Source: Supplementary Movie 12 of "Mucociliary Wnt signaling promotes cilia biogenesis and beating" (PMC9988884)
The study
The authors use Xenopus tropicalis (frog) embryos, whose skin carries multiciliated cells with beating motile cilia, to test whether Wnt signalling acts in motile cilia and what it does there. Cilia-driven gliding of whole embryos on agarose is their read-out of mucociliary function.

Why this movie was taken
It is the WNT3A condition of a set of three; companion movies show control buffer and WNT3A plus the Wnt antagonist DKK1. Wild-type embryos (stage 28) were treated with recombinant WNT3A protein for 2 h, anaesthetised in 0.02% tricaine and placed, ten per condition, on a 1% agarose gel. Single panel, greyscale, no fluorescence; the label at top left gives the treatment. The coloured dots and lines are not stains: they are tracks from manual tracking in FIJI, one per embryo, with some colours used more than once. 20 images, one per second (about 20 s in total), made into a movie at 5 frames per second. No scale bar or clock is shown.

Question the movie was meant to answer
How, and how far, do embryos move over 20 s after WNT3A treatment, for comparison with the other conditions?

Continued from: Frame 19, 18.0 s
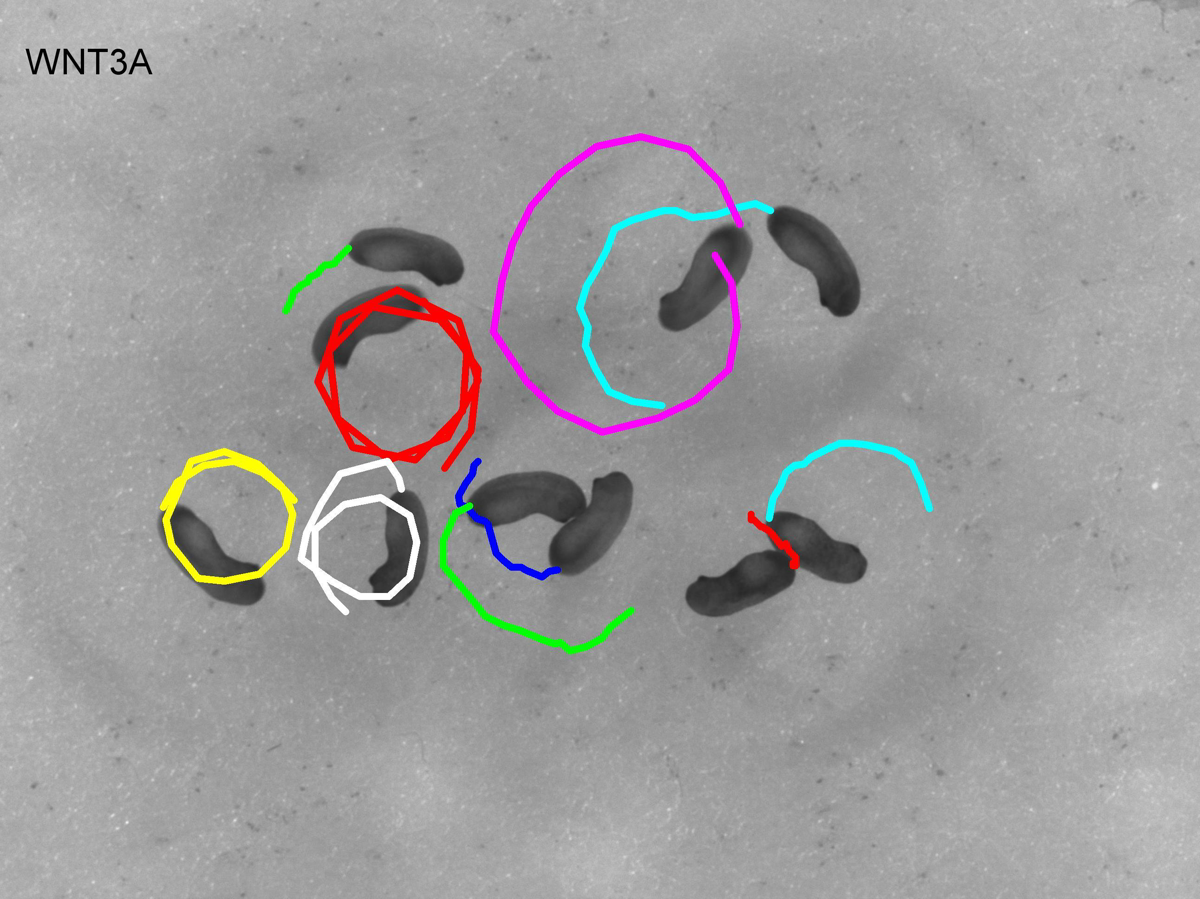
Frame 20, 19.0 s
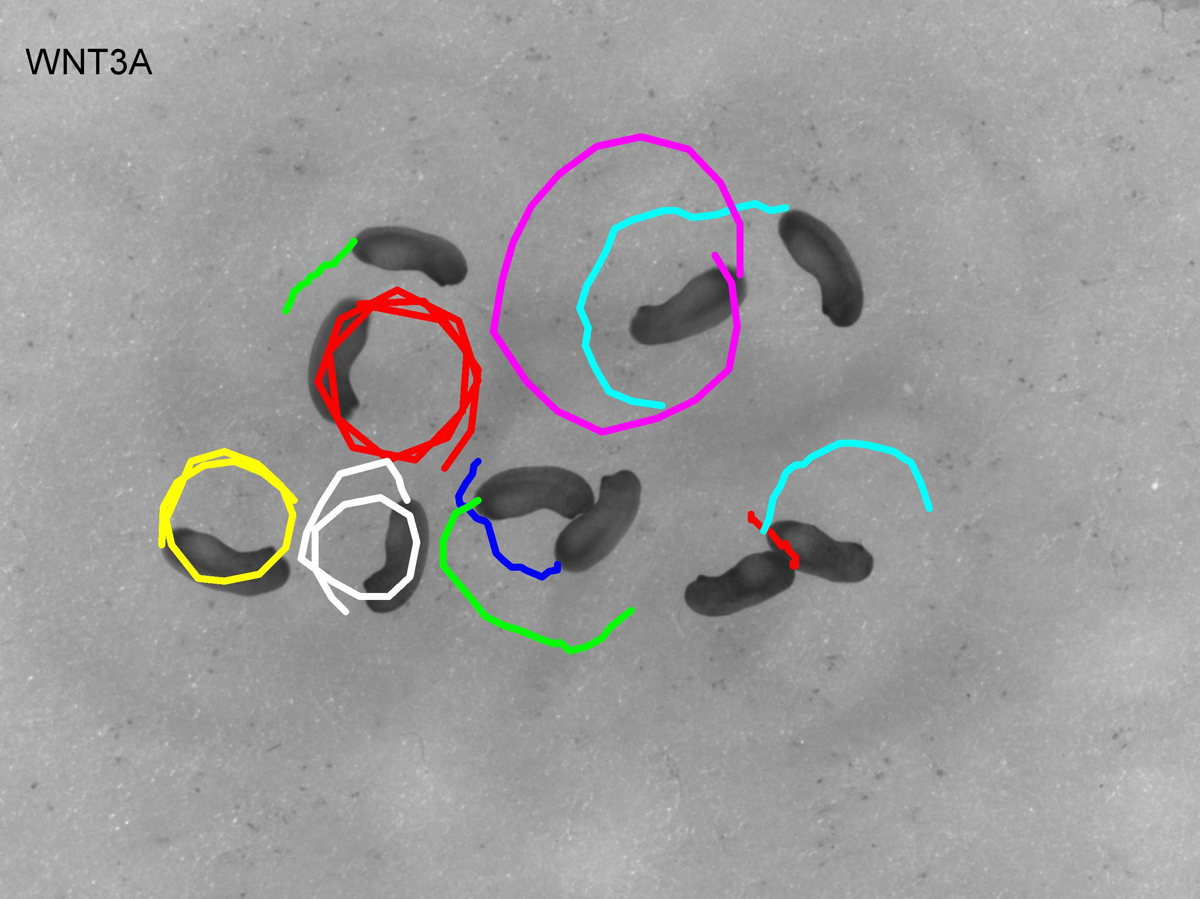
Ciliary thrust still drives the strong gliders as recording ends. The fastest embryo leaves the slow upper-left embryo behind and its tail again covers about half a body length in one second, so its output shows no clear decline over 19 s. The upper follower's tail passes its starting point and the animal keeps turning, now without contact, while its former leader has slowed to little more than half of its initial free speed. The embryo at the left edge continues its second lap.

The clockwise looping embryo creeps on, freely but much more slowly than before, so local adhesion, friction or weaker drive all remain possible. In the lower pair, the head pressed against the flank advances slightly as its neighbour shifts the same way. That neighbour gains little speed but stops turning toward its belly, so the contact probably opposes its normal steering. The stalled right-hand embryo stays put while its neighbour goes on sliding and turning past its tail.

WNT3A-treated cilia therefore support sustained gliding, but unevenly. Several of the strongest gliders end near earlier positions, so path length matters, and any WNT3A effect requires the control and DKK1 movies.

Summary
Motile cilia on multiciliated skin cells are known to sweep fluid tailward, pushing an embryo on agarose head-first. All ten WNT3A-treated embryos move without visible bending strokes at one image per second, which fits ciliary thrust under tricaine, although cilia are not resolved. Most glide from the first second, and all ten turn toward their concave ventral side, clockwise or counterclockwise, so shared drift is unlikely. The fastest turns almost 50° per second, laps in about seven seconds and is in its third lap by 18–19 s, its tail still covering about half a body length per second. Two neighbouring, oppositely turning embryos finish first laps around 11–12 s, and the upper follower circles once in about 18 s. Two others mostly creep or pivot.

Contact redirects or slows movement without always stopping it. The upper pair separates by 4 s, meets again around 10 s, when the follower slows and appears to push its leader, and is apart again from 16 s. The lower pair slides past, pivots almost free around 13 s and presses together again. On the right, one embryo stalls while its neighbour slides and turns past its tail.

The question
After WNT3A, embryos mostly glide head-first in arcs or loops. Over 19 s, tail paths range from 0.6 body lengths to nearly ten in the fastest, with a median of about three. They include tail swing. Start-to-end displacement understates the loopers' travel.

The movie answers how and how far these embryos move clearly: 0–4 s shows the onset, 9–15 s the repeated loops and 19 s the final tracks. Alone, it cannot show whether WNT3A changes gliding. Measured in the same way, the companion movies have shorter paths: medians of about 1.0 body length in control buffer and 0.7 with WNT3A plus DKK1, ten embryos each. This fits faster gliding after WNT3A and its reversal by DKK1. Each condition is a single dish, embryos collide, some control embryos are sharply bent, and one embryo in each companion movie also glides far (about six and nine body lengths). The difference is therefore that more embryos glide, rather than a higher top speed.

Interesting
1. All ten embryos turn toward their ventral side, and free gliders retrace similar loops. Body curvature probably sets the direction, but the amount of bend does not predict how tightly an embryo turns for the distance it travels, so uneven friction or ciliary force probably contributes. I am confident of the pattern and less so of the cause. Laying the same embryo on its other flank should reverse its rotation; mapping flow over back and belly would test uneven thrust.

2. Tail paths differ about fifteenfold under one treatment, and the upper-left embryo creeps even when free. This could reflect cilia number, beating, mucus, friction or unequal WNT3A response. I am sure of the spread, not its source. Bead-flow and high-speed cilia imaging of each embryo, before and after treatment, would separate these.

3. The looping embryo beside the left-edge one slows to less than half its speed after 16 s without visible contact, its body shape little changed. Adhesion, local friction or reduced beating could explain it; one event leaves low confidence. Repeating after cement-gland removal while imaging cilia during slowing would distinguish adhesion from reduced drive.

